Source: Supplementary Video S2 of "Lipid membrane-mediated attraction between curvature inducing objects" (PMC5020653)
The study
A cell-free model system. The authors attach avidin-coated polystyrene particles, about 1 µm in diameter, to giant unilamellar vesicles of DOPC lipid containing biotinylated lipid, and use confocal microscopy and particle tracking to test whether local membrane deformation produces forces between particles.

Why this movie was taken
It shows the wrapped condition, listed as three wrapped particles on a tense vesicle (wrapped particles are enclosed by membrane and protrude into the vesicle interior); a separate movie shows non-wrapped particles. Left: single confocal slices of a spherical vesicle, membrane in magenta (rhodamine lipid) and particles in green (BODIPY); overlap of the two colours looks whitish. Right: a three-dimensional rendering with x, y and z axes, with particle positions reconstructed from tracking, the particle-vesicle distance and the vesicle radius. Particles out of the slice may look faint or be missing on the left. Displayed in real time; the exact frame interval is not given for this movie, and many frames in the file are repeats. Scale bar 4.0 µm.

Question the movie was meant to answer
How do wrapped particles on the same vesicle move relative to each other over time, and does their motion suggest any interaction?

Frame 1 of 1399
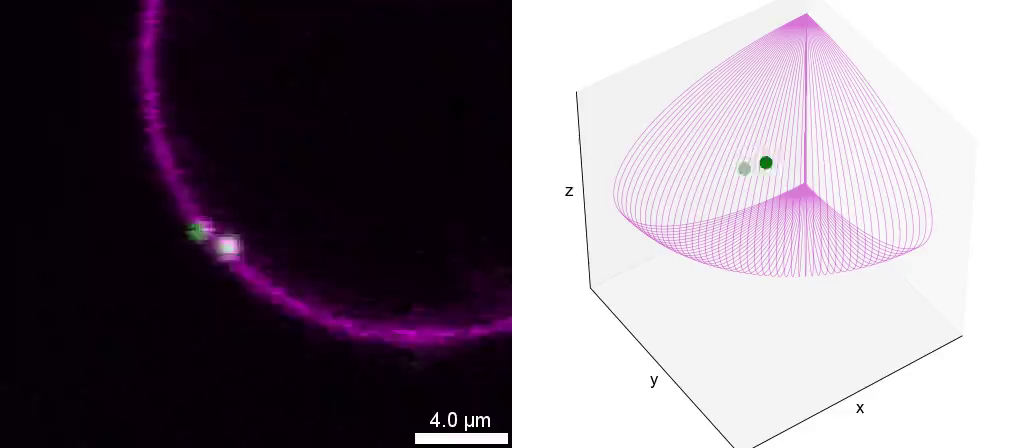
The system is a passive, cell-free membrane: a fluid DOPC bilayer closed into a giant vesicle, with avidin-coated particles about 1 µm wide bound to its biotinylated lipids. Avidin-biotin adhesion pays for bending the bilayer around a particle and for pulling in area against tension. A wrapped particle therefore sits on the lumen side, enclosed by membrane and presumably still joined to the vesicle by a strongly curved neck. Because the bilayer is fluid, the particle can diffuse along it. The experiment asks whether the deformations around neighbouring particles overlap and produce a force, which would bias their Brownian motion toward or away from each other.

Here the rhodamine-labelled membrane follows a smooth arc with no visible undulations, as expected under tension. Two particles sit on it about 1.4 µm apart centre to centre, close to contact for their size. One overlaps strongly with rhodamine signal, consistent with wrapping; the other shows mostly BODIPY with membrane signal beside it, so this slice alone does not establish its wrapping, perhaps because it lies off-plane or moved between channels. The third particle is not evident in either panel. One close pair could reflect attraction, chance or direct sticking; only their later motion can separate these.

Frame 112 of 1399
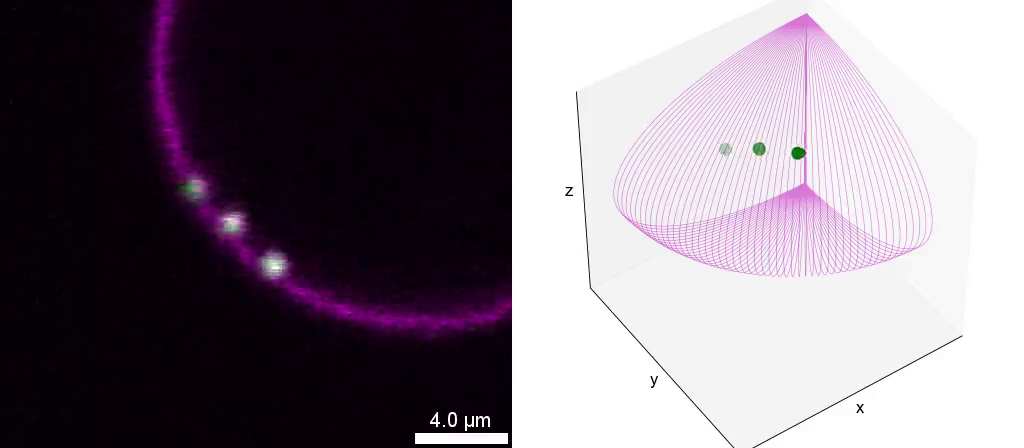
The particles diffuse within the fluid bilayer while still bound to it, and so far nothing suggests they are glued together. In the slices containing both, the original pair mostly keeps a centre spacing of about 1.3–1.5 µm, while the upper one dims and appears luminal to the contour. Both then drop out of the slice together for a short spell and return about 2.0 µm apart. Now three particles lie along the membrane, about 2.2 and 2.6 µm apart. If the original pair is among them, as the continuing faint upper signal suggests, it has separated, which argues against permanent avidin-biotin bridging. A weak, reversible attraction remains possible, as does chance.

The joint loss means the slice moved relative to the vesicle. The contour radius later shrinks from about 12.0 to 11.5 µm as the three come into view, so the third was probably brought into focus, not carried in by diffusion.

All three overlap with rhodamine-lipid signal, supporting wrapping. I should revise my earlier doubt about one particle: both of the pair later showed strong overlap, so its mismatch probably reflected motion between channels. BODIPY clumps appear just outside the membrane only while the pair is out of the slice; they are not tracked and are probably separate, unwrapped material.

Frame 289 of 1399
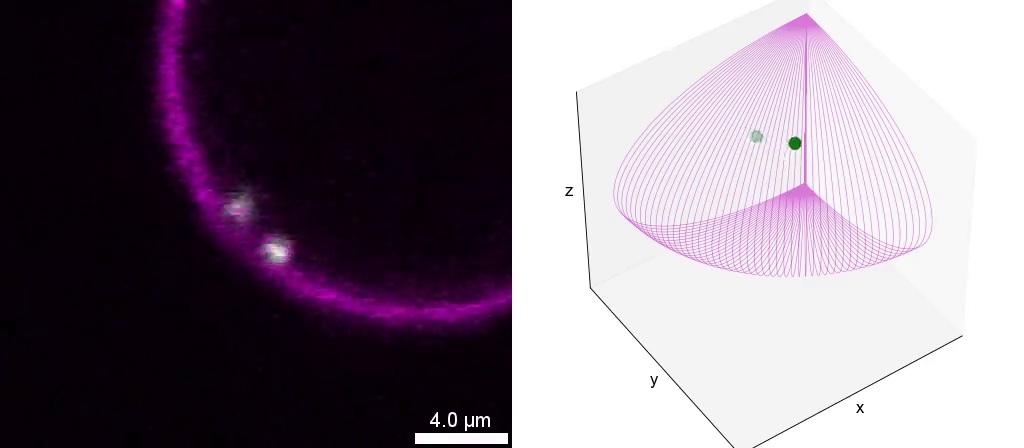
The wrapped particles keep wandering along the fluid bilayer, and their spacing rises and falls instead of closing steadily. The upper two of the three approach from about 2.2 to 1.3 µm, while the lower gap first opens from 2.6 to about 3.4 µm and then closes to 2.1 µm. The upper two images then run together and only two particles remain distinct, so identities across that moment are uncertain; one has probably left the focal plane.

The two still visible sit about 2.0–2.5 µm apart, separate to 3.3, return to 1.8, reopen to 3.2 and end near 2.7 µm. Such reversals fit Brownian motion and argue against a rigid bridge between these two. Staying within a few micrometres could still reflect a weak attraction, but this short, selective view cannot show it.

The upper particle later dims and appears farther inside the contour, probably because it is moving out of the focal plane along the curved vesicle. In-slice spacings may therefore understate true separation. Rhodamine signal still coincides with both particles, so neither shows signs of unwrapping.

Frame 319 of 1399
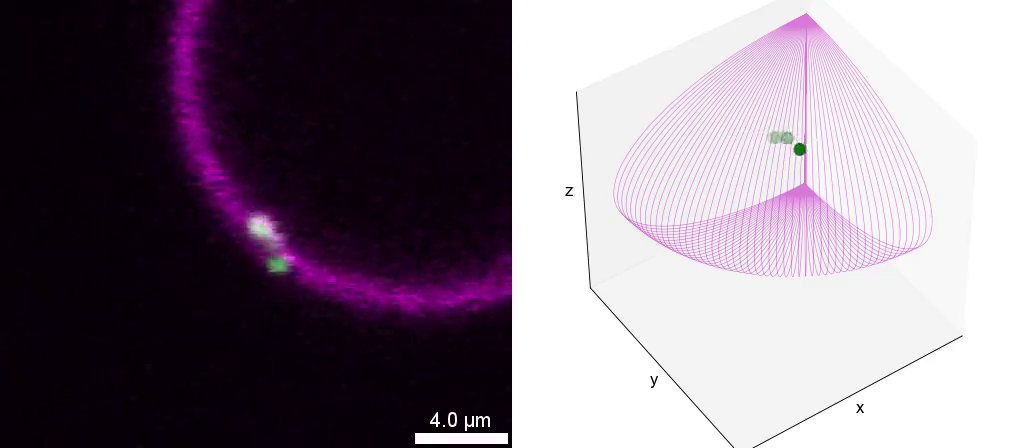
The two wrapped particles draw together, but without locking in place. Their in-slice spacing falls from about 2.7 to 1.5 µm, then opens slightly to 1.7 µm. This could be a bout of weak membrane-mediated attraction or ordinary diffusion; a single approach cannot tell them apart. Part of the closing may also be geometric: the upper particle sharpens and returns to the rhodamine-labelled contour, fitting the earlier idea that it had been out of focus. The contour itself shrinks from about 11.0 to 10.3 µm in radius around an unmoved centre, so the slice is moving away from the vesicle's equator and depth is changing for both.

A third position is tracked briefly, then lost and tracked again, where faint signal lies between the pair. It is probably the third particle at another depth, although a split detection of the upper one is possible. The lower particle ends mostly BODIPY-labelled and slightly outside the contour, with rhodamine signal offset beside it. The slice moving away from it, or motion between channels, explains this better than unwrapping, which this slice cannot establish.

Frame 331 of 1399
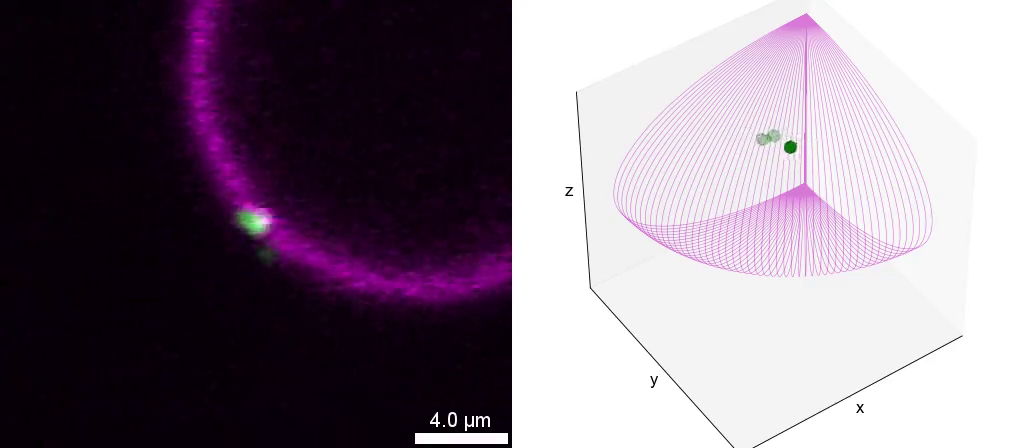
The two visible particles stay close without locking, and a third neighbour now looks real. The in-slice gap falls from about 1.7 to 1.4–1.5 µm and stays there, small changes that Brownian motion within the fluid bilayer can explain. Three separate positions remain tracked throughout, which makes a split detection of the upper particle less likely.

All three reconstructed positions shift in the same general direction, while the membrane contour shrinks to about 9.8 µm in radius without its centre moving sideways. A slice moving farther from the vesicle's equator would do both, so the shared travel is not evidence of attraction; persistent spacing is the more relevant clue, though still too brief to prove it.

The lower particle fades and lies about 1 µm outside the contour, as a particle nearer the equator than the slice should. Its wrapping cannot be judged here. The upper particle keeps rhodamine overlap, increasingly offset toward the lumen, which could reflect its enclosing membrane or motion between channels.

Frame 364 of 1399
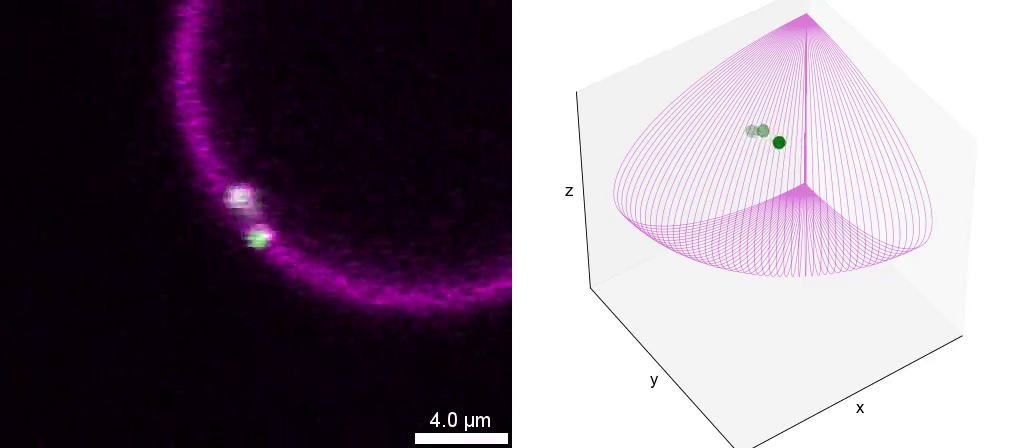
The three wrapped particles now sit as a compact, flexible row on the bilayer, staying neighbours while their gaps keep changing. The lower one brightens back into focus, and the third becomes distinct between the outer two, confirming it as a separate particle. The outer pair spreads from about 1.4 to 2.4 µm in the slice, then closes to 2.0 µm. When all three can be resolved, the middle one stays about 1.3 µm from the lower, while appearing only 0.7–1.0 µm from the upper; gaps below a particle diameter mean those two must also be offset in depth.

This loose persistence is what a weak membrane-mediated attraction jostled by thermal motion could produce, though slow diffusion from a close start remains possible. The contour widens from about 9.8 to 10.3 µm in radius, so the slice moves back toward the equator; that shift explains the lower particle's return to focus and adds no evidence of a force.

The luminal rhodamine offset I ascribed to the upper particle was probably partly the middle one overlapping it. The lower particle regains partial rhodamine overlap, so its earlier offset need not mean unwrapping.

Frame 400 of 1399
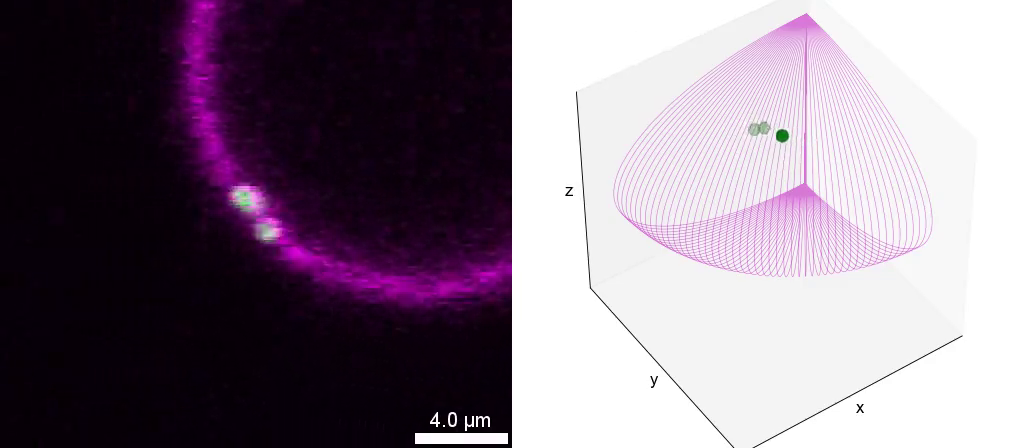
The wrapped particles remain loosely clustered while rearranging within the fluid bilayer, with no sign of a fixed, rigid assembly. The in-slice gap between the outer two narrows from about 2.0 to 1.5 µm, reopens to 2.2 µm, then settles near 1.8 µm. Midway, the upper particle dims and appears luminal to the contour, and only two positions are tracked. Either the middle particle left the slice or it blurred into its neighbour, so identities are uncertain here. All three are then resolved again: the middle one first lies between the others, about 0.9 and 1.3 µm from them, then close to the upper one.

I should refine the "row" I described: at the widest moment the three just fit in line, but across a 1.5–1.8 µm outer gap particles about 1 µm wide cannot, so the middle one must then sit at a different depth, making a bent or triangular group along the membrane.

Repeated recovery of short gaps modestly favours weak, reversible attraction, though slow diffusion could still produce it. Rhodamine overlap persists on all three, with no sign of unwrapping.

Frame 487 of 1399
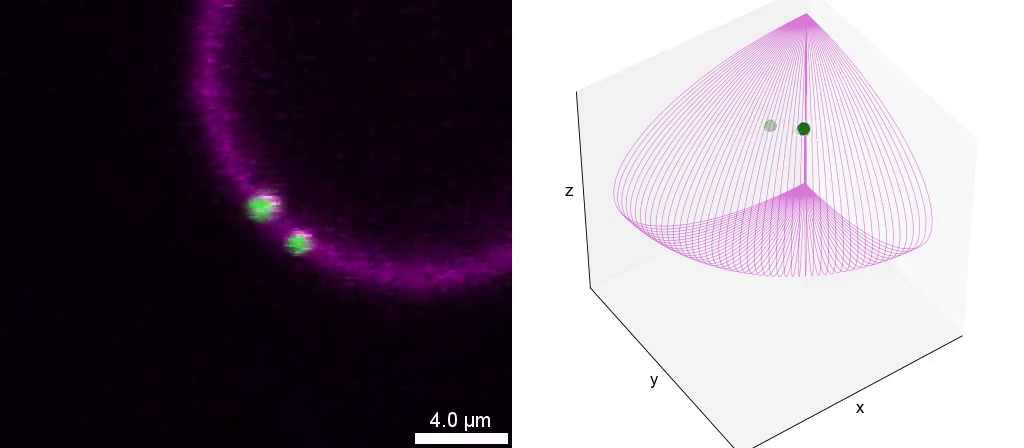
The particles loosen slightly as they keep diffusing in the fluid bilayer, showing that their cluster has no fixed geometry. The gap between the outer two fluctuates around 1.7–2.0 µm, then opens to about 2.2 µm late in the interval. Most of this late widening accompanies the lower particle's slide along the contour, away from its neighbour. The contour also shrinks late, from about 9.8 to 9.2 µm in radius, as the slice moves farther from the vesicle's equator. Because both particles stay on the contour, that cannot by itself open a gap running along it.

The middle particle is tracked intermittently and then lost. The upper signal also dims and appears luminal before returning bright to the contour, so particles are probably moving through focus. Whether the same one returns is uncertain.

This opening, comparable to earlier ones, fits thermal motion with or without a weak attraction, and argues again against rigid bridging. Both visible particles end more BODIPY-dominated with rhodamine fringes, but the contour also looks dimmer and the channels may be offset, so this is no evidence of unwrapping.

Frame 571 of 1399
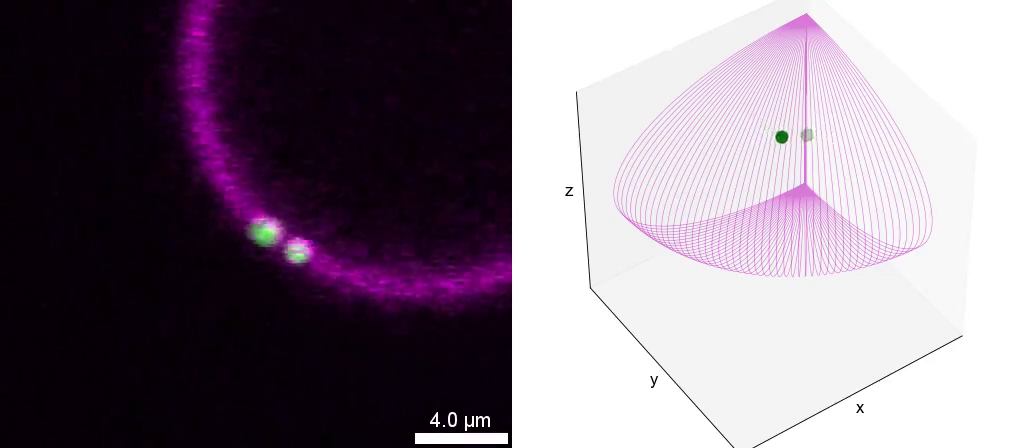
The particles separate and then come back together, showing again that they move freely in the fluid bilayer without a permanent bond. Their in-slice gap first widens from about 2.2 to 3.0 µm, hovers at 2.7–3.0 µm for most of the interval, then drops to about 1.7 µm, mostly in the last part. In that final approach the lower particle slides back along the contour while the upper one moves toward it. The vesicle does not move sideways; the contour's small swelling and shrinking reflects slice height, and both particles stay near it, so depth should contribute little to a gap running along the membrane.

Recovery from nearly three particle diameters is what a weak membrane-mediated attraction could produce, but one fast approach after a long pause also fits Brownian motion. The third particle is untracked, so its influence cannot be judged.

The upper particle keeps a rhodamine-rich luminal side as it moves, which fits enclosing membrane and makes motion between channels alone a weaker explanation; a fixed channel offset remains possible. The lower particle regains rhodamine overlap, giving no sign of unwrapping.

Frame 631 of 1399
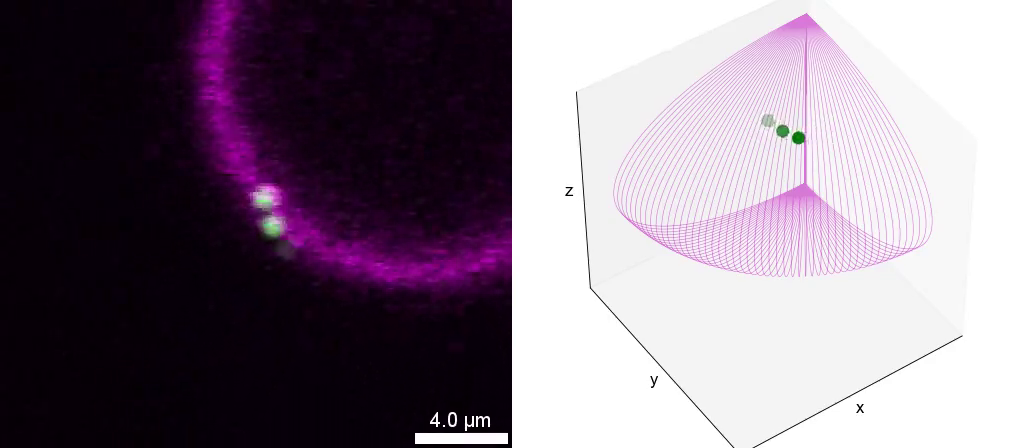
The three wrapped particles regroup into a loose chain on the fluid bilayer, with two close neighbours and a more mobile third. The middle particle is resolved beside the upper one early on, and three positions stay tracked afterward. I should correct my last note: the enlarged upper spot was probably these two overlapping, so the final "approach" may partly reflect a mix-up between them.

The upper two stay about 0.9–1.3 µm apart in the slice, even as both blur and appear luminal, so they probably change depth together. The lower one withdraws from the middle from about 1.4 to 2.0–2.3 µm, then returns to 1.1 µm. Such rejoining modestly favours weak, reversible attraction, though Brownian motion still suffices. For the near-contact upper pair, depth changes could explain the small variations, so this interval alone cannot exclude bridging.

The lower particle ends faint and outside the contour as it leaves focus, so its wrapping cannot be judged; the others keep rhodamine overlap.

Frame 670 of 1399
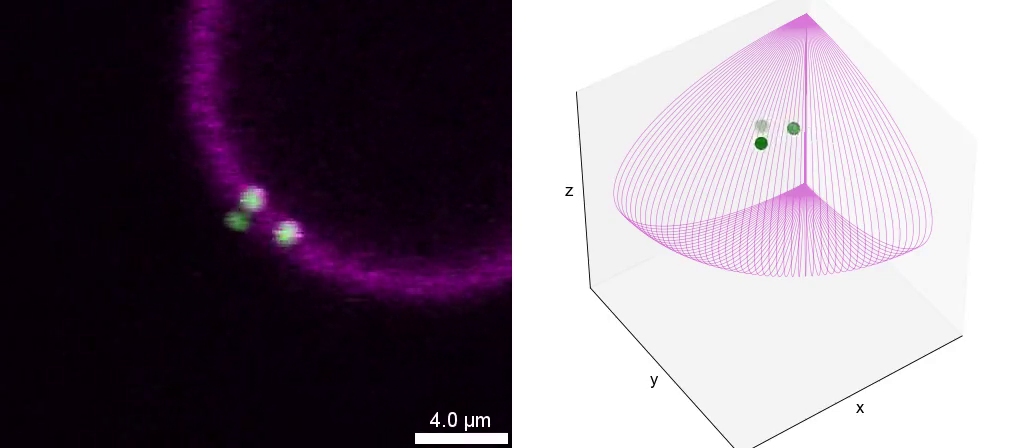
The wrapped particles rearrange from a chain into an open triangle, as bodies free to move in a fluid bilayer can. The lower one breaks away, its in-slice gap to the middle particle rising from about 1.2 to 2.4 µm, fastest midway, then easing to 2.2 µm. Its distance to the upper particle peaks near 3.0 µm and returns to 2.1 µm as the two draw together.

The upper and middle particles stay about 1.1–1.3 µm apart while the line joining them turns by roughly 50°, leaving the middle one dimmer and outside the contour, probably at another depth. Persistent near-contact fits short-range attraction, but a stuck pair could also pivot this way. The third particle's partial return favours attraction only weakly; Brownian motion suffices.

The lower particle is again bright and rhodamine-overlapped, supporting loss of focus, not unwrapping, as the reason it faded. The contour is also thinner and shifted, so the slice probably cuts the vesicle differently, and some spacing change may be geometric.

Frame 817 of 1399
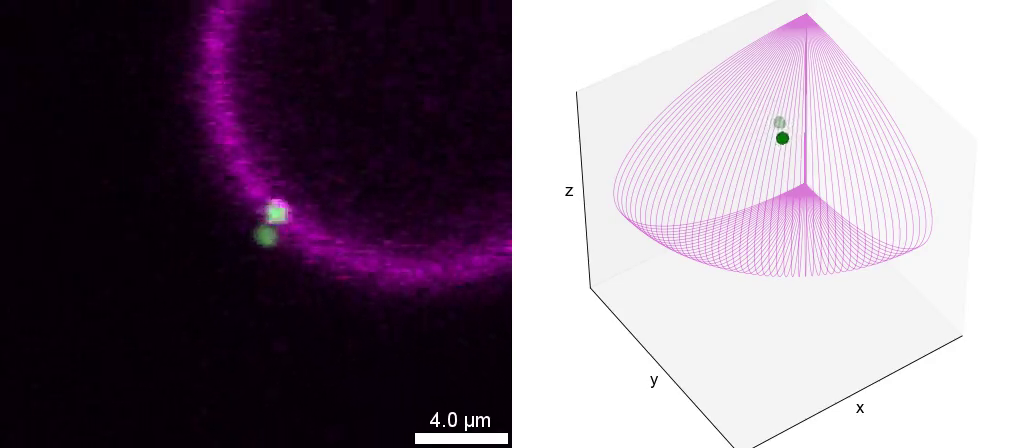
The wrapped particles reshape their group from an open triangle to a bent chain, and then only a close pair remains in view. The upper and middle particles keep an in-slice gap of about 1.1–1.2 µm whenever all three are resolved. The third closes on the middle one from about 2.2 to 1.6 µm, then swings around to its far side at 1.6–1.7 µm while its gap to the upper particle widens from 1.8 to 2.5 µm. It dims and is lost, probably to another depth.

The remaining two stay 1.1–1.2 µm apart while their joining line swings by roughly 45° and back, if they are the same pair. Such steady near-contact fits a stronger short-range attraction than I had favoured, but also sticking; free diffusion alone fits less well. The third particle's looser association remains compatible with Brownian motion.

The middle particle regains rhodamine overlap midway, then a dim one again lies outside the contour. On a curved vesicle, particles nearer the equator than the slice would appear outside, so this is no evidence of unwrapping.

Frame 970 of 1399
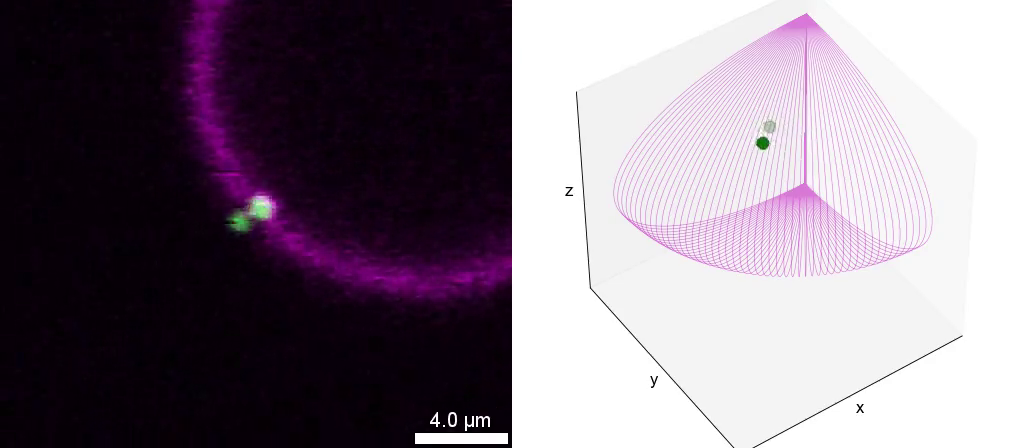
The two visible particles behave as a persistent, freely pivoting pair, held close together while the fluid bilayer still lets them reorient. Their in-slice gap stays at about 0.9–1.2 µm, with no escape, while the joining line rocks back and forth several times within a range of roughly 55°. This repeated turning argues against a rigid link and strengthens the case for a short-range attraction, but a sticky contact that can rotate would look much the same. The third particle is still untracked, so its influence is unknown.

One particle remains about 1 µm outside the contour throughout. It probably lies closer to the vesicle's equator, so the true separation exceeds the in-slice gap: if both ride on a sphere of the 12 µm radius seen in the earliest slices, they are about 1.7–2.0 µm apart, which would be close association and not contact. Alternatively, the outer one may be held mainly by its partner. Its rhodamine overlap is weak, so its wrapping cannot be confirmed here. Late on, both lie farther outside the contour, the outer one fades and only one position is briefly tracked, while the other looks mostly BODIPY-labelled. It then regains rhodamine overlap as the slice returns, more like a change of focus than unwrapping.

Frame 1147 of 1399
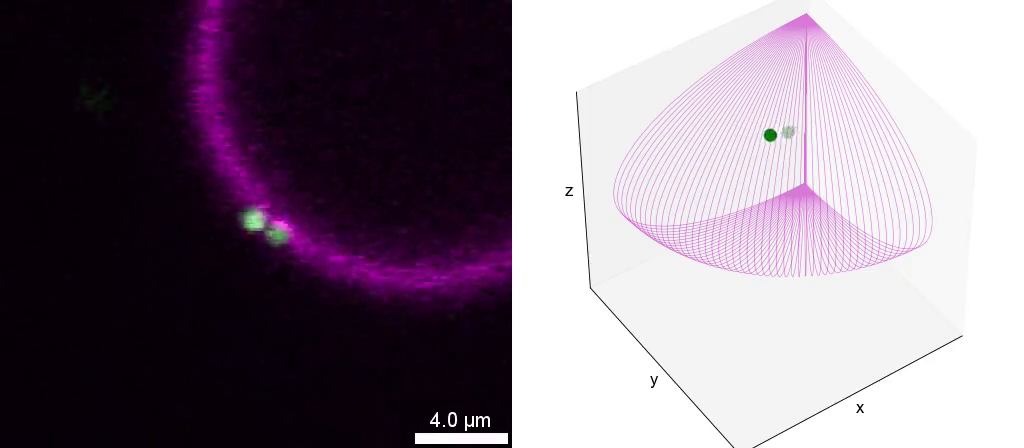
The two tracked particles remain a close, freely pivoting pair, as expected if something holds them together while the fluid bilayer lets them rearrange. Their in-slice gap mostly stays at 1.0–1.3 µm, while the line joining them turns by roughly 100°, then swings back about 60° and partly forward again. Midway their images run together, the gap reads only 0.6–0.8 µm and a single position is tracked, so they overlap in projection and could have exchanged identities. Just after this they lie along the contour, where depth differs little, and their 1.0 µm gap shows real near-contact. Persistent closeness without a fixed orientation fits short-range membrane-mediated attraction, but rolling adhesive contact would look similar.

Before the images merge, the formerly outside particle swings onto the contour and gains rhodamine overlap. This weakens my suggestion that its partner mainly held it and supports its own attachment to the vesicle. The lower particle ends dimmer with rhodamine offset toward the lumen, which fits enclosing membrane or a channel shift.

The third particle stays untracked; a BODIPY spot about 4 µm outside the membrane, bright early and faint later, is probably unbound material.

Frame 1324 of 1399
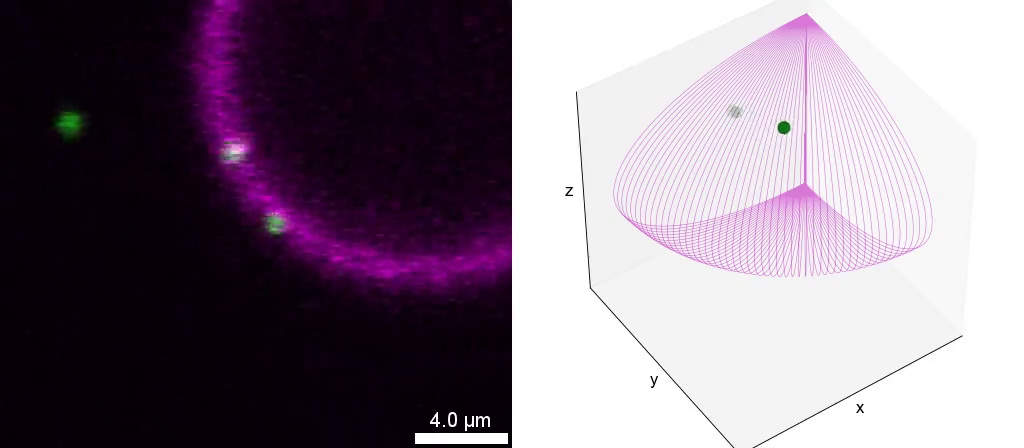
The close pair comes apart, so whatever held these wrapped particles together is reversible. Through the first half their in-slice gap stays at 1.1–1.2 µm, then it opens progressively to about 1.5, 2.0, 2.8 and finally 3.5 µm, the widest so far, with one particle travelling up the contour and the other remaining lower down. The final gap runs along the contour, where depth adds little, so the separation is real.

If these are the same two particles, I should step back from my suggestion of sticking or rolling adhesive contact: biotin-avidin bonds of this kind are essentially irreversible at room temperature (PMC10214445), so a bridged pair should not release. Long closeness followed by escape fits a weak, short-range attraction that thermal motion can overcome. Midway the lower particle fades outside the contour and then brightens while the upper one dims. The contour radius grows from about 9.2 to 9.8 µm over that moment, so one shift of the slice toward the equator explains both. Two positions are tracked throughout, and the untracked third particle is unlikely, though not excluded, as a substitute.

Both particles overlap with rhodamine signal, the lower one only partly at the end. A round BODIPY body about 6 µm outside the membrane has almost none, as expected for an unbound particle.

